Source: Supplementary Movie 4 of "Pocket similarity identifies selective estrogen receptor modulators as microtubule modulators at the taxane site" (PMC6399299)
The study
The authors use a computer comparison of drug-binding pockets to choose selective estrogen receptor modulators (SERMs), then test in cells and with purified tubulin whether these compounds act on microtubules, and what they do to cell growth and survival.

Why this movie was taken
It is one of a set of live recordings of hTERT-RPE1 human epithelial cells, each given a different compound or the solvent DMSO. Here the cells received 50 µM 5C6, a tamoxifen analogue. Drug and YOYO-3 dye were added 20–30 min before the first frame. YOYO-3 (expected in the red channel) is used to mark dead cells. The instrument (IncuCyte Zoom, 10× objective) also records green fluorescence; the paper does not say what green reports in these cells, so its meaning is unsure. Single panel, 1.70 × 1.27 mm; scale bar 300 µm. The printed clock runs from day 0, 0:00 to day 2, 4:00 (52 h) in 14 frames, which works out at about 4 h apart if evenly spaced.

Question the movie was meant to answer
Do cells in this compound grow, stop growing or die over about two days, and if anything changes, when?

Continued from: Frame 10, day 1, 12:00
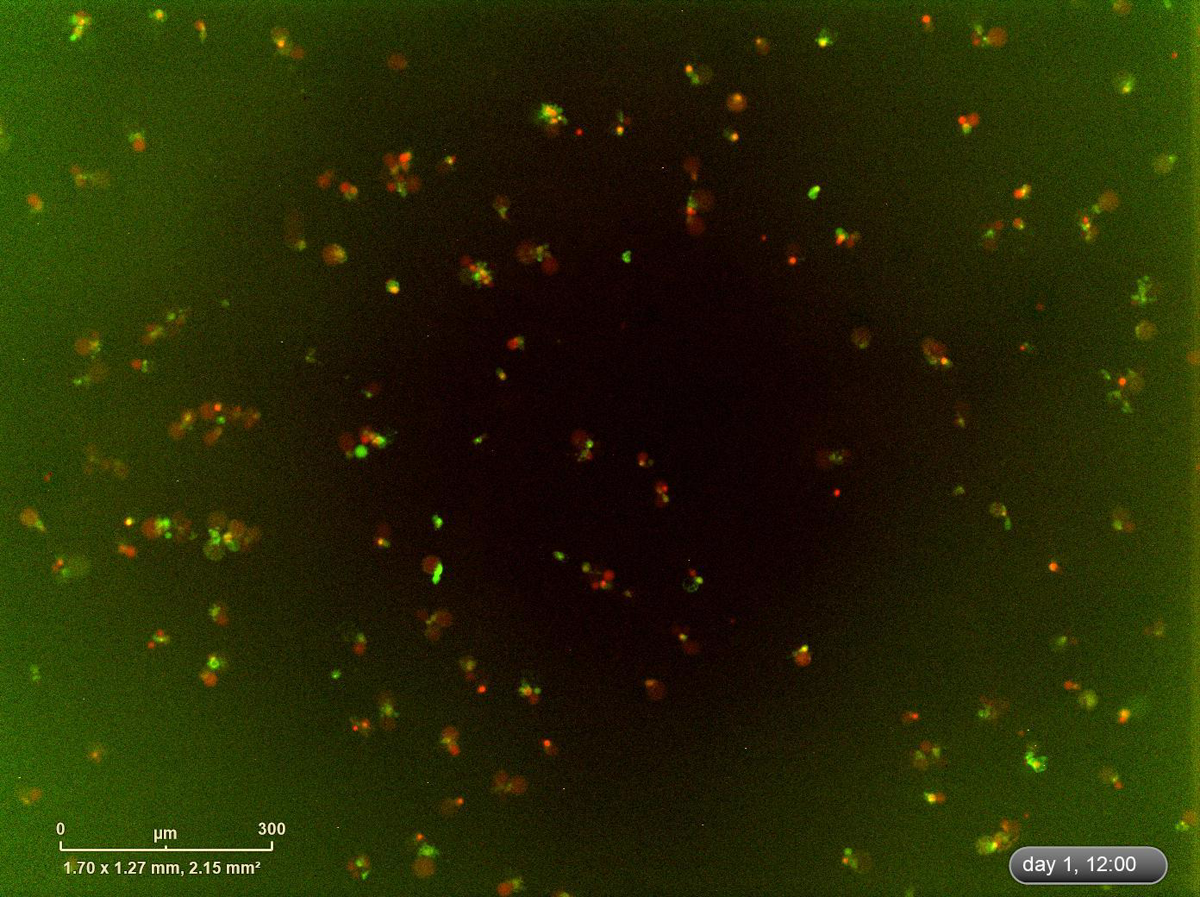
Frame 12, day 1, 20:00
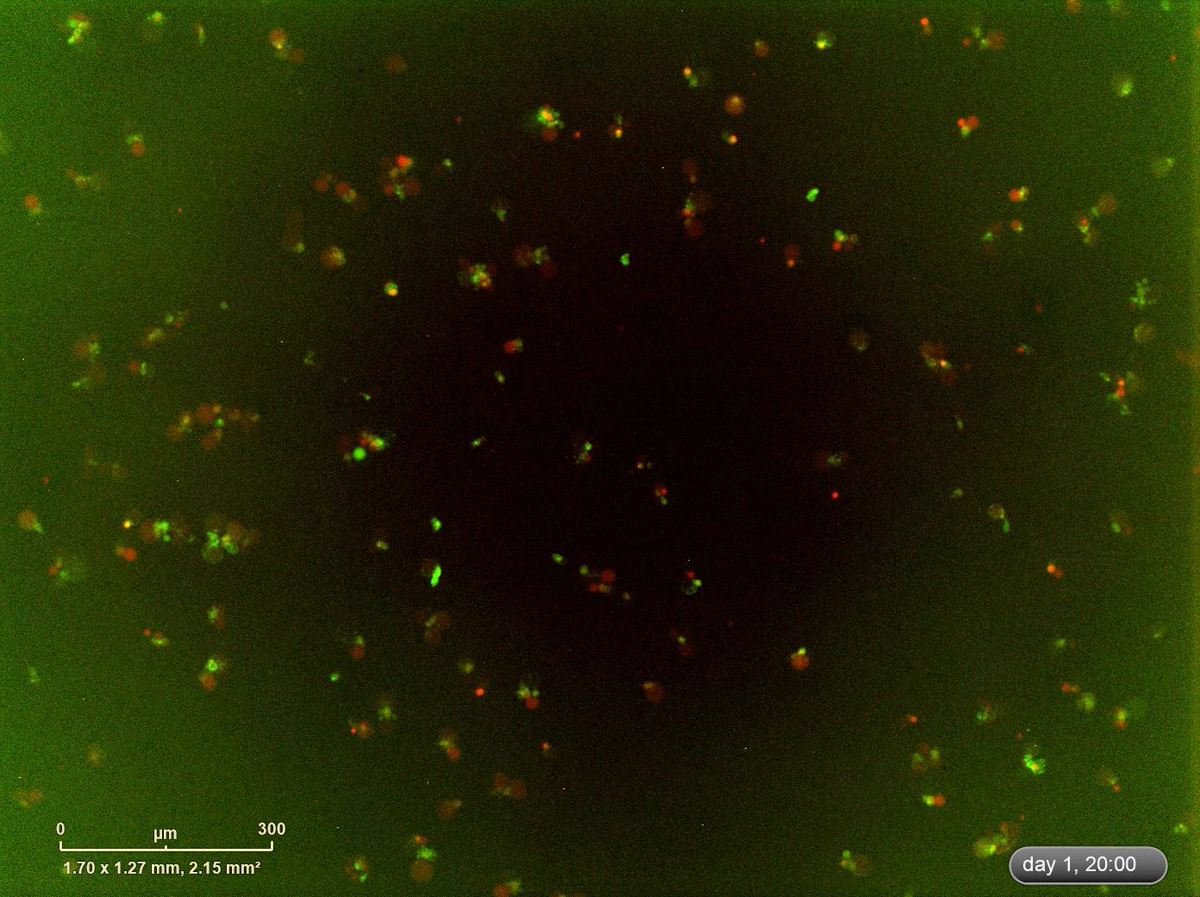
The dead cells are now losing stainable nucleic acid faster than new balloons fill, so emptying is becoming the main change. The loss runs through most of the population: stain summed around each nucleus falls by about a fifth in eight hours, and over half the nuclei have now lost most of the concentrated signal they held at 12 hours. The YOYO-3 balloon beside the bright green body lower left of centre, filled at 24 hours, fades steadily to a faint outline while its green neighbour stays bright. A corpse near the centre and another left of it lose their balloons and keep mostly green remnants. In the companion 5C7 movie, where cells died later, YOYO-3 holds up over the same hours, so bleaching alone is unlikely; leaky membranes and continued DNA digestion probably explain the loss, though dye may also unbind.

Release still continues in some late corpses. In the chain of remains at left, a sharp spot gives way to a broad, dim body by 40 hours, and the bright clump above centre, whose first balloon is now distinct, shows a second small one by 44 hours.

The retained green is probably trapped or aggregated material that drains more slowly than DNA, though its identity is unknown. No cell spreads or divides, so there is still no regrowth.

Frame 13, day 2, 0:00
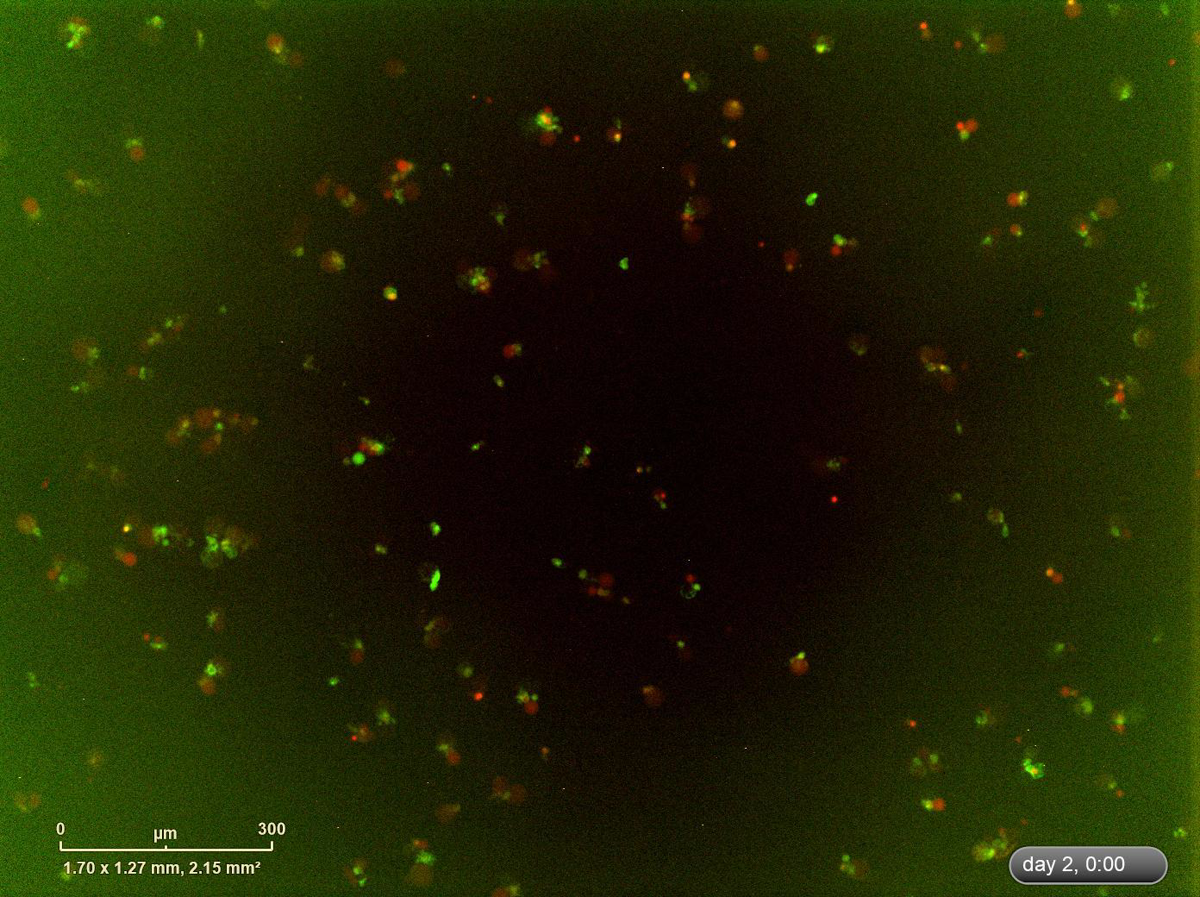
The dead cells go on losing stainable nucleic acid, and the pace has not let up: stain around the nuclei falls by roughly an eighth in these four hours, about as fast as before. The stretched balloon in the upper left, already fading by 36 hours, is barely visible, and the weak balloons around the large green clump near the left edge dim further. A corpse below and right of centre loses most of its YOYO-3 and keeps a small green remnant, and a compact spot near the lower edge left of centre dims sharply. Only about one nucleus in eight still holds most of the concentrated stain it had at 12 hours, so the loss is now general, though a few compact spots resist.

Continued DNA digestion and leakage through failed membranes probably drive this; slow loss of dye from DNA could add to it. Because the outlines of many corpses change little, the remains fade more than they fall apart. The bright green bodies hold their shape and position, which fits inert remnants better than living cells, since RPE1 cells normally crawl and spread. At 48 hours I see no division or regrowth.

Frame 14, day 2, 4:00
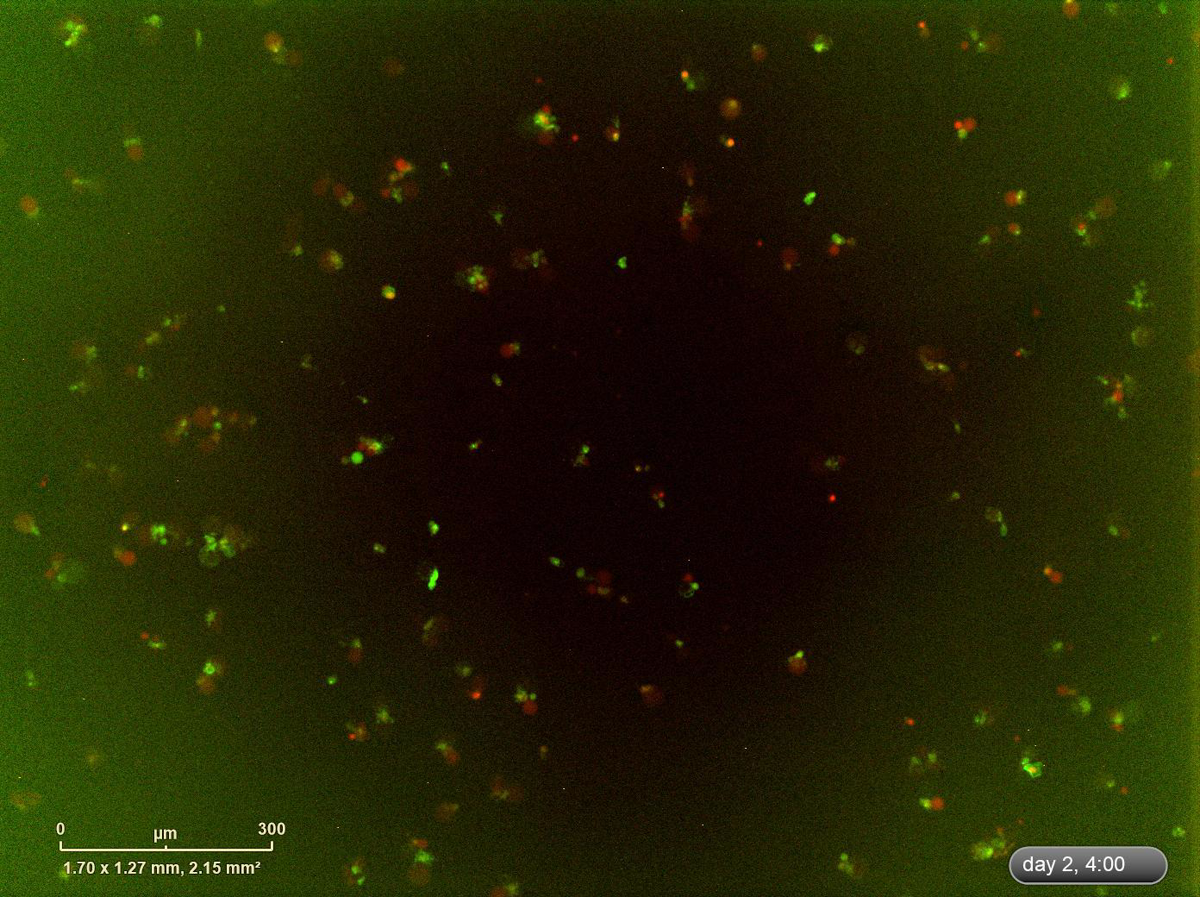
The population ends as it has been since about eight hours: dead, with its remains still steadily losing stainable nucleic acid. Stain around the nuclei falls by about another eighth in four hours and is now roughly half its 24-hour level; only about one nucleus in ten keeps most of the concentrated signal it had at 12 hours. Near the left edge, one YOYO-3 balloon and the weak stain beside a neighbouring remnant fade until mostly green is left, and the balloon under the bright clump above centre dims slightly. A ring-like green shell below centre and the bright green bodies change little, so what drains most slowly is probably trapped or aggregated protein. Those bodies still have not spread or moved relative to their neighbours, and most carried YOYO-3 earlier, so they are unlikely to be survivors.

Over 52 hours, then, I see no growth or division: most cells became permeable within four hours, nearly all by eight, and no surviving clone appeared. In the companion DMSO movie the cells spread and nearly fill the field over the same time. That contrast and the speed favour acute drug toxicity, probably to membranes or organelles, over death after mitotic arrest. It does not exclude 5C6 acting on microtubules; at 50 µM the cells simply died too soon for this recording to show it.

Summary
RPE1 cells stay alive behind a plasma membrane that holds protein in and YOYO-3 out, and their cytoskeleton keeps them spread. Under 50 µM 5C6 this organisation fails quickly. At 0:00, 20–30 min after drug addition, nearly all cells are already compact and many are knobbly, but only about one in ten carries clear YOYO-3. By 4 h about three quarters are YOYO-3-positive, mostly with a compact spot that is probably a shrunken nucleus, while their green signal falls, as if soluble label leaks out while dye enters. Pale balloons suggest swelling membrane. Nearly all the rest fail by 8 h, and a last few by 12 h.

The corpses then decay out of step. Nuclei brighten slightly to about 16 h. From 20 to about 32 h, compact spots in many become broad or sprout dim YOYO-3 balloons, with little total stain lost, probably as chromatin loosens and spreads. From 36 h, stain drains steadily from most of the population, leaving green remnants; by 52 h the stain around the nuclei is about half its 24 h level and still falling. No cell visibly spreads, crawls or divides.

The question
The cells die, mostly within 4 h and nearly all by 8 h, with no growth or regrowth to 52 h. The movie answers this clearly for this field and dose: the 0:00, 4 h and 8 h frames show loss of membrane integrity, and those from 16 h to day 2, 4:00 show no recovery. YOYO-3 loss late on is corpse decay, not survival. In the companion DMSO movie, cells start spread, multiply and nearly fill the field with few dead, so the solvent and dye do not explain the death. Cells given the analogue 5C7 are still mostly spread at 4 h and die later.

It answers only partly when and how death begins. There is no pre-drug frame, and 4 h sampling hides individual deaths. The speed argues against death after mitotic arrest, but a microtubule effect is not excluded.

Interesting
1. DNA stain spreads into rounded balloons, mostly 12 h or more after cells became permeable, then fades. Nuclear envelopes may fail late, with nucleases digesting DNA inside leaky membrane sacs. Cells killed by 5C7 also pass from compact spots to rounded YOYO-3 bodies, so the sequence may not be particular to 5C6. I am confident of the sequence, but not the mechanism. Bleaching alone is unlikely, because 5C7 corpses brighten while these fade. Labelled lamin and histone, membrane dye, and nuclease inhibition would test it.

2. A few bodies keep bright green for about two days although most carried YOYO-3 earlier. Green also fills DMSO cells, so drug fluorescence is an unlikely source; aggregated protein or resealed blebs are likelier. I am fairly confident they are not living cells. Identify the green source, bleach to test mobility, and replate to test viability.

3. Cells are compact and knobbly before most admit dye, whereas DMSO cells are spread at that time, so contraction probably precedes membrane failure. It could be apoptotic or injury-driven blebbing, or contraction triggered by microtubule damage through GEF-H1 and RhoA, as microtubule drugs do in other cells (PMC13559774, PMC7339229). My confidence is moderate for the order and low for the cause. Record every minute from before drug addition, with caspase, mitochondrial and microtubule reporters, and test ROCK or caspase inhibitors and lower doses.

